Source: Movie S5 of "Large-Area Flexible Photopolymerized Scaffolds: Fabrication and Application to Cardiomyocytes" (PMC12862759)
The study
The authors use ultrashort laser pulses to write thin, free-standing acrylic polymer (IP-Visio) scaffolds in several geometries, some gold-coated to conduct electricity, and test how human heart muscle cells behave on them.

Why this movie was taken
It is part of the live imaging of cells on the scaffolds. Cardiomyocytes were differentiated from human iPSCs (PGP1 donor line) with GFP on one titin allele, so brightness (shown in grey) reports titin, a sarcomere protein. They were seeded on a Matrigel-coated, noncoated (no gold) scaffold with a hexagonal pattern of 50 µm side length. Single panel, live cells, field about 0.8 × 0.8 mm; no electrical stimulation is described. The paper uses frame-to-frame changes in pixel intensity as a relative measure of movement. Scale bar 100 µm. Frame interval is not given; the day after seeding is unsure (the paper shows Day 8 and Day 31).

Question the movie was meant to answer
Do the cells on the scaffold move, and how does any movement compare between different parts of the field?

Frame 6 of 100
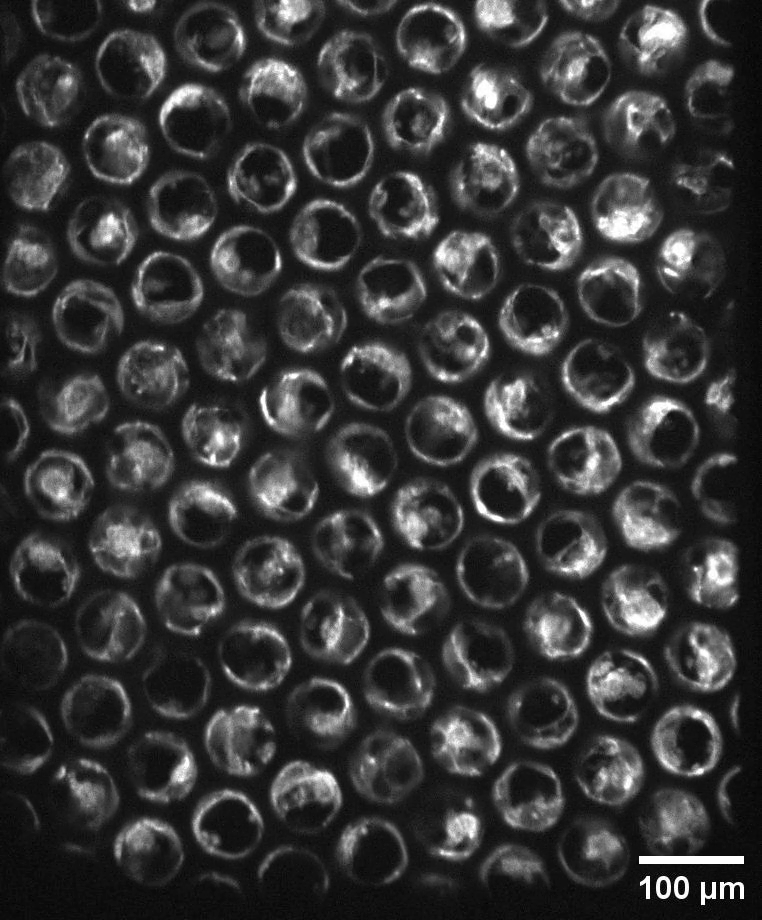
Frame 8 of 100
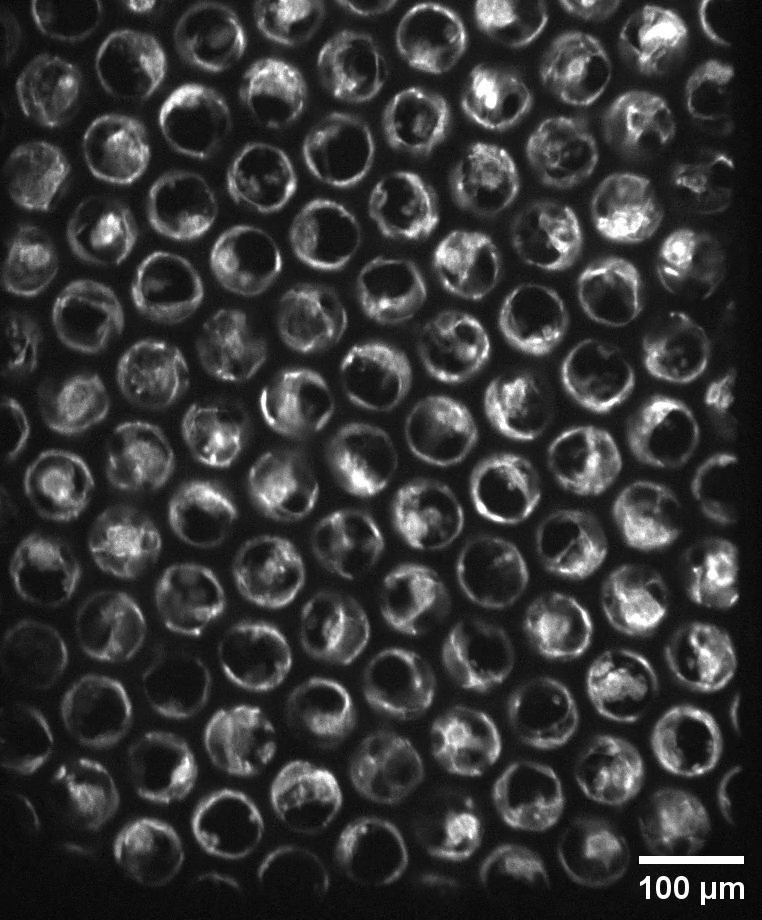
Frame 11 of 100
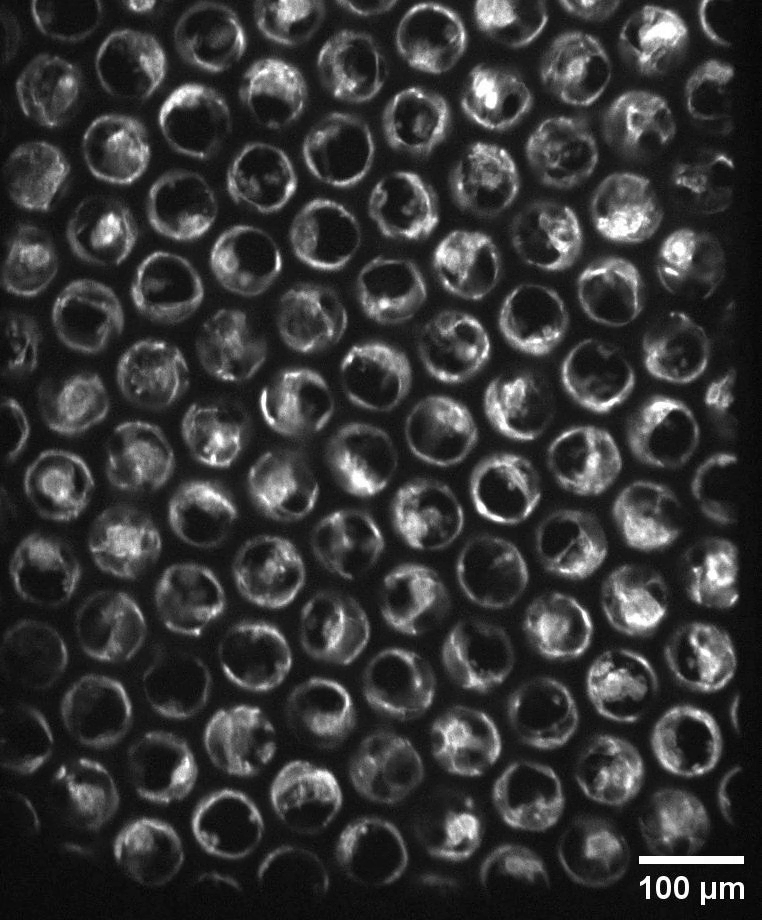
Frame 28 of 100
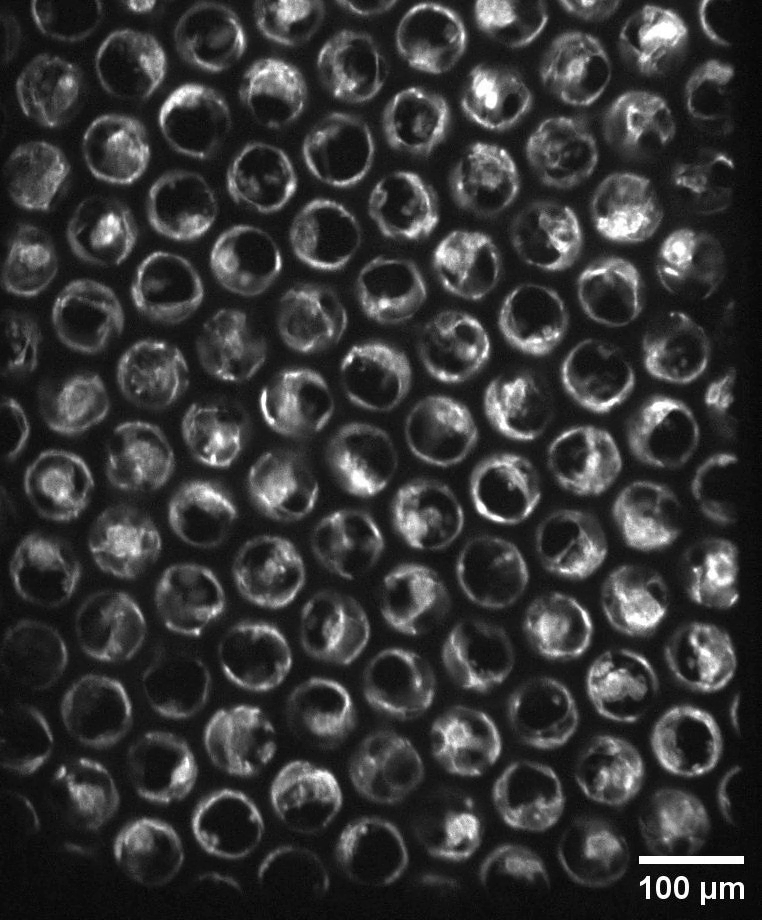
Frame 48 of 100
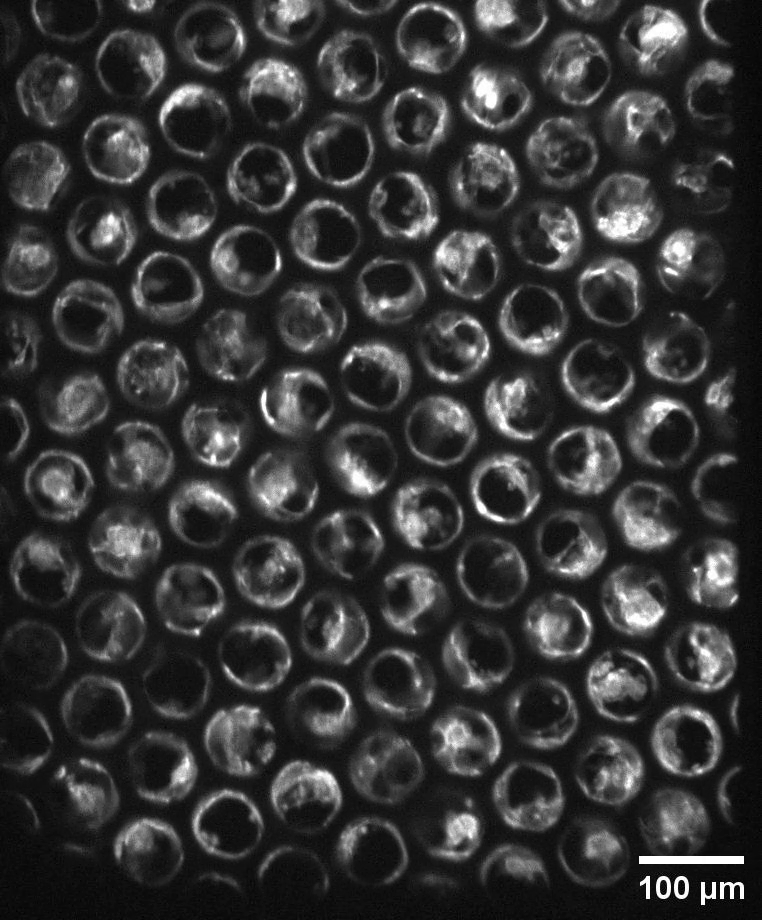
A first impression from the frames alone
Pores that look like separate muscle islands keep one rhythm through all ten beats. The frames show tissue in nearly every pore contracting together near frames 5, 15, 25, 35, 44, 54, 63, 73, 83 and 92, with no pore skipping or drifting, although little titin signal crosses the struts in this plane. Independent pacemakers would be expected to drift apart (established). Inference: the pores share a trigger. This could be muscle over the strut faces out of plane, titin-negative cells such as fibroblasts forming an electrical bridge, or mechanical pacing through the flexible polymer. The paper's fixed z-stack of a similar scaffold makes out-of-plane muscle the leading explanation. A non-muscle or mechanical route would be the more novel result.

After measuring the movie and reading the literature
Honeycomb heart muscle beats together via strut muscle
Heart muscle in all 80 measured holes of one plastic honeycomb beats together; the holes probably only look separate in this focal plane, because a different, fixed scaffold of the same design carries muscle over 126 of 129 measured walls, but the link was not tested in the live tissue.

First, what is untested: nothing here shows how the holes are coupled. There was no live z-stack, voltage or calcium imaging, gap-junction block, contraction block or bridge cutting.

The observation holds. In one movie, heart muscle in 80 of 80 measured holes shows all ten beats, with amplitude varying about 5%; a separate 73-region set shows no extra beats. No hole drifts by more than about 0.013 frames per beat. The scale bar and blank margin do not follow the beat. Tissue deforms inside holes rather than sliding rigidly: whole-hole shifts are about 0.3 um and not aligned between neighbours. No onset wave is resolved, though relaxation timing is weakly clustered in space and single lags reach about 0.6 frame.

How do separate-looking holes share a trigger? Probably they are not separate. In a different, fixed scaffold of the same type (S7), the hole plane looks like this movie: 0 of 129 walls carries titin above a low threshold. About six to ten slices away 128 of 129 do, and 126 are bridged at their weakest point; stricter cuts give 110 and 74. The coated stack S8 gives 117, 112 and 94 of 118. By eye the bridges are striated, and Figure 4a shows sarcomeres on walls between holes. In the live plane only 9 of 174 wall midpoints beat visibly. That fits muscle lying out of plane, but does not show it in this sample. Lactate purification and a clamped scaffold make fibroblast bridging or mechanical pacing less likely without excluding them. The first reader had already ranked out-of-plane muscle first; the novel routes gain no support.

Synchrony repeats in S4 hexagon fields (260/288 and 212/288 blocks) and in S6, but only 129/288 blocks follow in the dim S4 fibre panel, and S3 is inconclusive.

The paper reports this. Movie S5 is titled as synchronised beating, Figure 3b plots ten whole-field pulses matching this movie, and the text notes sarcomeres aligned between neighbouring pores. Figure 2 and Figure S1 do not show this experiment. Only hole-by-hole timing is new. Chambered myocytes that synchronise on contact, fibroblast bridging and mechanical synchronisation are published. I score it low: real, already in the source paper, and probably ordinary.

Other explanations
(1) Fibroblast or other titin-negative bridge: fibroblasts couple myocytes on chip (PMC3123623). GFP-titin cells were lactate purified, but purity was not measured, and titin-negative cells would be invisible in the live movie. As main route about 5%. (2) Mechanical pacing through polymer: published for hiPSC-CM spheroids (PMC8313529). The scaffold is described as clamped to glass and pore shifts are about 0.3 um and uncoordinated; the strut itself is dark, so polymer strain was not measured. About 3% as main route; a minor role is not excluded. (3) Passive drag of non-beating tissue: rigid motion explains a median 4% of the change (up to 17% in the most shifted pores), which argues against it but cannot show each pore is active. About 1%. (4) Stage shake, illumination or codec: scale bar and blank margin do not follow the beat, global shift 0.05 px. Below 1%. (5) External pacing: caption says spontaneous. Below 1%.

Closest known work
PMC12862759 (source; opened) is nearest: same movie, same synchrony, strut sarcomeres shown. Left as new: only per-pore timing (80/80 pores, drift within 0.13%). PMC517946 (opened): rat cardiac myocytes in agarose microchambers synchronise after contact through microchannels; same principle, but single cells or small groups. PMC3123623 (opened): fibroblast-bridged cardiomyocytes synchronise with slower conduction and sometimes lose synchrony; no loss here, but ten beats is short. PMC8313529 (opened): hiPSC-CM/fibroblast spheroids synchronise mechanically without contact, irregularly; here regular, and bridged in the fixed sister sample. PMC10295015 (opened): synchronous hiPSC-CMs on suspended fibres; different geometry. PMC8178324 (abstract only): synchronised intervals in cardiomyocyte clusters.

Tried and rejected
First pore finder missed or offset some pores; redone by ring matching. First strut counts in S7 and S8 mislocated the lattice (spacing about 88-92 px, not about 150) and are discarded; redone. Onset wave: gradient intervals include zero and centroid plane R2 is 0.013. The offset gradient along x, -0.020 frames per 100 um, has an interval touching zero (-0.045 to +0.004). Reproducible per-pore lags may be local waveform shape or real delay; not separable at this frame rate. S3 synchrony: inconclusive. Beat correlation of all dark pixels (0.85) is probably mostly blur from pores, since only 9/174 strut midpoints beat clearly. Striation judged by eye only.

